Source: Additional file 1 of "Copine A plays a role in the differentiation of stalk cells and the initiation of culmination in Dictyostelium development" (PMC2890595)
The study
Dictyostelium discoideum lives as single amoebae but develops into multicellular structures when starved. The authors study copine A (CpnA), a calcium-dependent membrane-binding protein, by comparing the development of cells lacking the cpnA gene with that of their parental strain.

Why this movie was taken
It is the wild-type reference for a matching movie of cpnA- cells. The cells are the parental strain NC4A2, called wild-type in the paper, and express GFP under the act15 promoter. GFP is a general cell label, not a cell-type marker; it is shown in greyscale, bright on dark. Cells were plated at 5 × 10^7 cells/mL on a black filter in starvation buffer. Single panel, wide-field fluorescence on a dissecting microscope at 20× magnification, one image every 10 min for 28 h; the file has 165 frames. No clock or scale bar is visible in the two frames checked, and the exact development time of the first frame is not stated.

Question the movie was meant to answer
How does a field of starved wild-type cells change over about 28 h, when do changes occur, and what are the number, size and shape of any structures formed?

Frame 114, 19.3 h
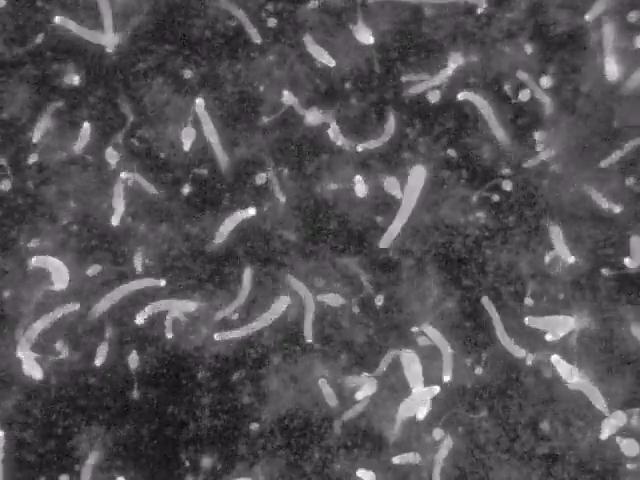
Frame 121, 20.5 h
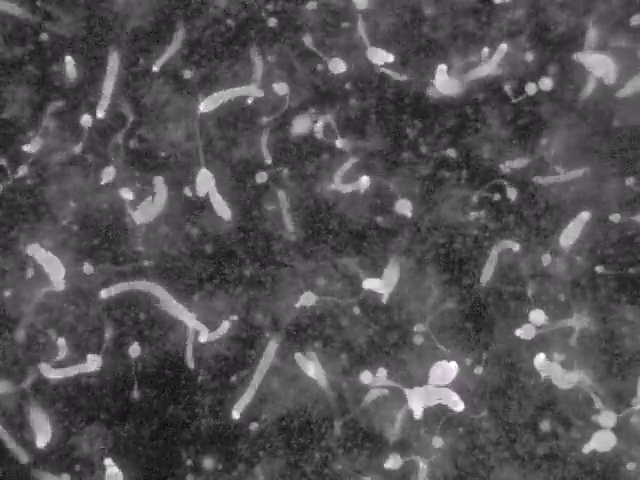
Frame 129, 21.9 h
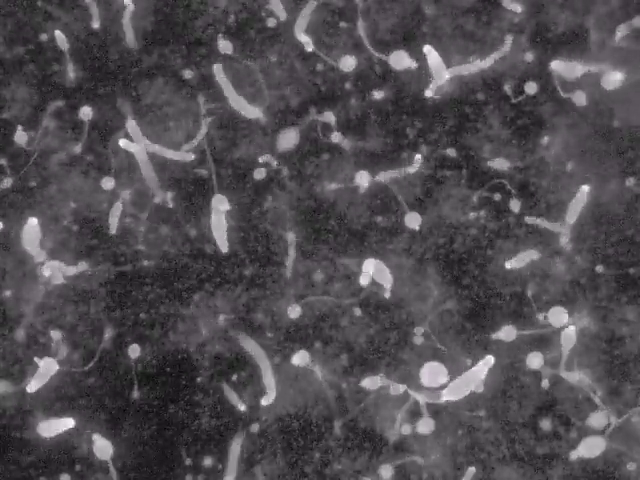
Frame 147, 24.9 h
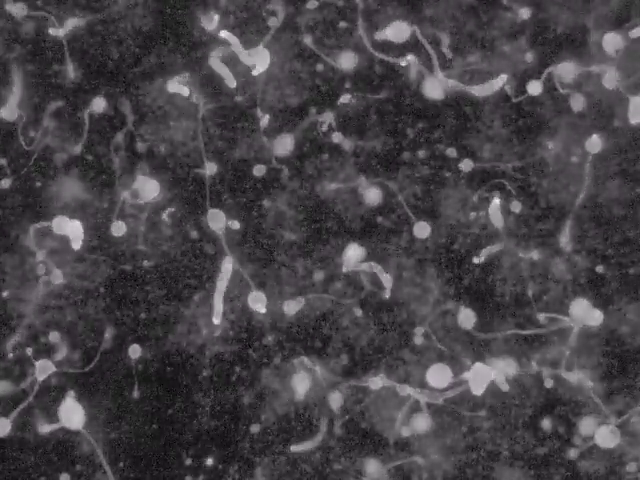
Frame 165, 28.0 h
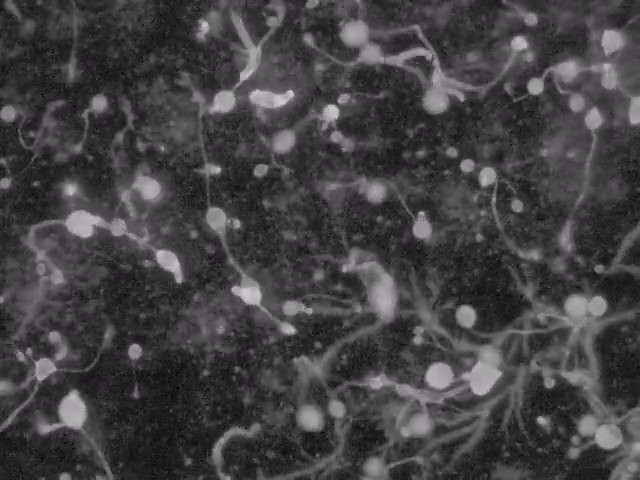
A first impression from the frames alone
Late branching cords draw in residual cells after most of the field has culminated. Frames: the lawn around the lower-right heads is even until about 26.3 h. Tapered, branching cords are visible by 27.1 h, and by 28.0 h they form a dendritic network reaching the central mass. The lawn between them darkens, and earlier measurement found no net local gain in brightness. Knowledge: aggregation streams branch and taper this way, but they belong to early starvation. Inference: cells that missed the first aggregation regain chemotactic competence about 20 h later, perhaps around a signal from the fruiting bodies or from cells released by collapsing heads. This would be a second, local round of aggregation. Alternatives are fungal hyphae, bacteria-fed regrowth followed by starvation, or liquid flow along stalks.

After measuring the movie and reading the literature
Leftover amoebae gather again after fruiting bodies form
In one corner of one wild-type movie, about a day into starvation and after most structures had become fruiting bodies, the haze of leftover cells pulls together into broad branching streams, which looks like a second local round of gathering without added food.

What cannot be tested comes first: there is one wild-type field, frames are 10 min apart, single cells are not resolved, no signalling reporter was used, and the movie ends before any new mound could form.

Starved Dictyostelium amoebae normally stream together within hours, then make slugs and fruiting bodies. Here, after most of the field had culminated, a second set of streams appears in the lower right. It is real. The diffuse lawn condenses into tapering, joining cords: 12 of 12 lower-right tiles gained strong new cord signal, against 1 of 36 elsewhere, and that one adjoins the region. The same detector finds the first aggregation and stays low for hours before the event. Gaps darken while cords brighten, with regional loss and no net gain. Cords rise over about 70 min, first at the right edge and some 40 min later at the centre. A few were visible in the corner slightly earlier than first reported.

The best reading is renewed streaming by leftover cells. Liquid flow was the main rival. It predicts that loose material is carried along, but 58 of 119 background specks between the cords stayed put, much as in control areas, with no mean shift. Broad cords formed at the expense of nearby lawn argue against fungal filaments, and a lawn that fades beforehand argues against regrowth. A small stationary aggregate nearby had been clearing a halo for hours.

Two parts of the first interpretation need changing. The lawn maps onto the footprints of the earlier mounds, with 0 of 76 shifted maps doing as well, so many of these cells were probably shed when mounds broke up and need not have missed the first aggregation. And nothing shows that fruiting bodies send the signal. Whether the order of onset is relay or a gradient of readiness remains open. One narrow mass balance around cords showed gain without loss, which I could not resolve.

The cpnA- movie shows no such network (0 of 1), though cells left in a slug track round up into small mounds. This says nothing firm about copine A.

The paper's text does not mention the event in the passages read; Fig. 2 stops at 24:10 and its crop leaves out this corner. Leftover cells are known to stay able to aggregate, shown after refeeding. I found no report of an unfed late round, but searched only open papers, and it may be familiar at the bench. Imaging past 28 h, faster and closer, would settle it.

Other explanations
1. Liquid film or capillary flow lining up loose cells (about 5%). For: directional onset, humid chamber. Against: 50-110 min rise; 58 of 119 background specks stay put, as in control areas, with no mean shift; heads not displaced.
2. Regrowth on contaminating bacteria, or spore germination, then starvation (about 4%). Against: lower-right lawn falls from frame 84 on and heads do not visibly empty. For: lawn GFP is an imperfect cell count, so slow growth is not fully excluded.
3. Fungal or other filaments (about 2%). Against: about 100 um wide as imaged, bright in the GFP channel, form with loss of nearby lawn and no net gain. No stain or plating test exists.
4. Focus, display or compression effect (about 1%). Against: local, ordered, unshifted.
Within the favoured reading, the right-to-left order may be a relayed signal or a gradient in readiness. Lawn brightness alone does not explain it, but nothing here separates the two.

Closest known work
Nearest: PMC4184345 (opened). Up to 15% of starved wild-type cells do not aggregate, are alive and keep the ability to aggregate; its Movie S2 legend says they aggregate after bacteria are added and eaten. Same: leftover cells aggregate after the first round. Left as new here: no food was added, much of the lawn traces to mound footprints, and the late round appears as a branching network in order across the field.
PMC7081983 (opened at passages): loners explained by a quorum-based decision; no later unfed aggregation in passages read.
PMC5157950 (opened at passages): a model in which every cell can eventually aggregate; not an observation.
PMC2323234 (opened at passages): time-lapse of many strains; no second round in passages read; movies not viewed.
PMC7190356 and PMC10985001 (abstract openings only): dedifferentiation, and forced refeeding; different trigger.

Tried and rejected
- Mass balance in a 16-px strip around cords showed gain only, no loss. This went against simple local condensation; the dimming correction came from other areas and the strip is narrow, so the regional test was preferred.
- Mean ridge strength on raw frames did not separate regions, because speckle dominates.
- Distance to bright structures does not test attraction.
- The central mass grew from 1253 to 1984 bright pixels between frames 147 and 165, but it was moving and slumping and had begun growing before cords arrived, so feeding by cords is not shown.
- A single front speed (67 px/frame, about 60 um/min) is not relied on: R2 0.35. Onset also correlates weakly with lawn brightness (-0.32).

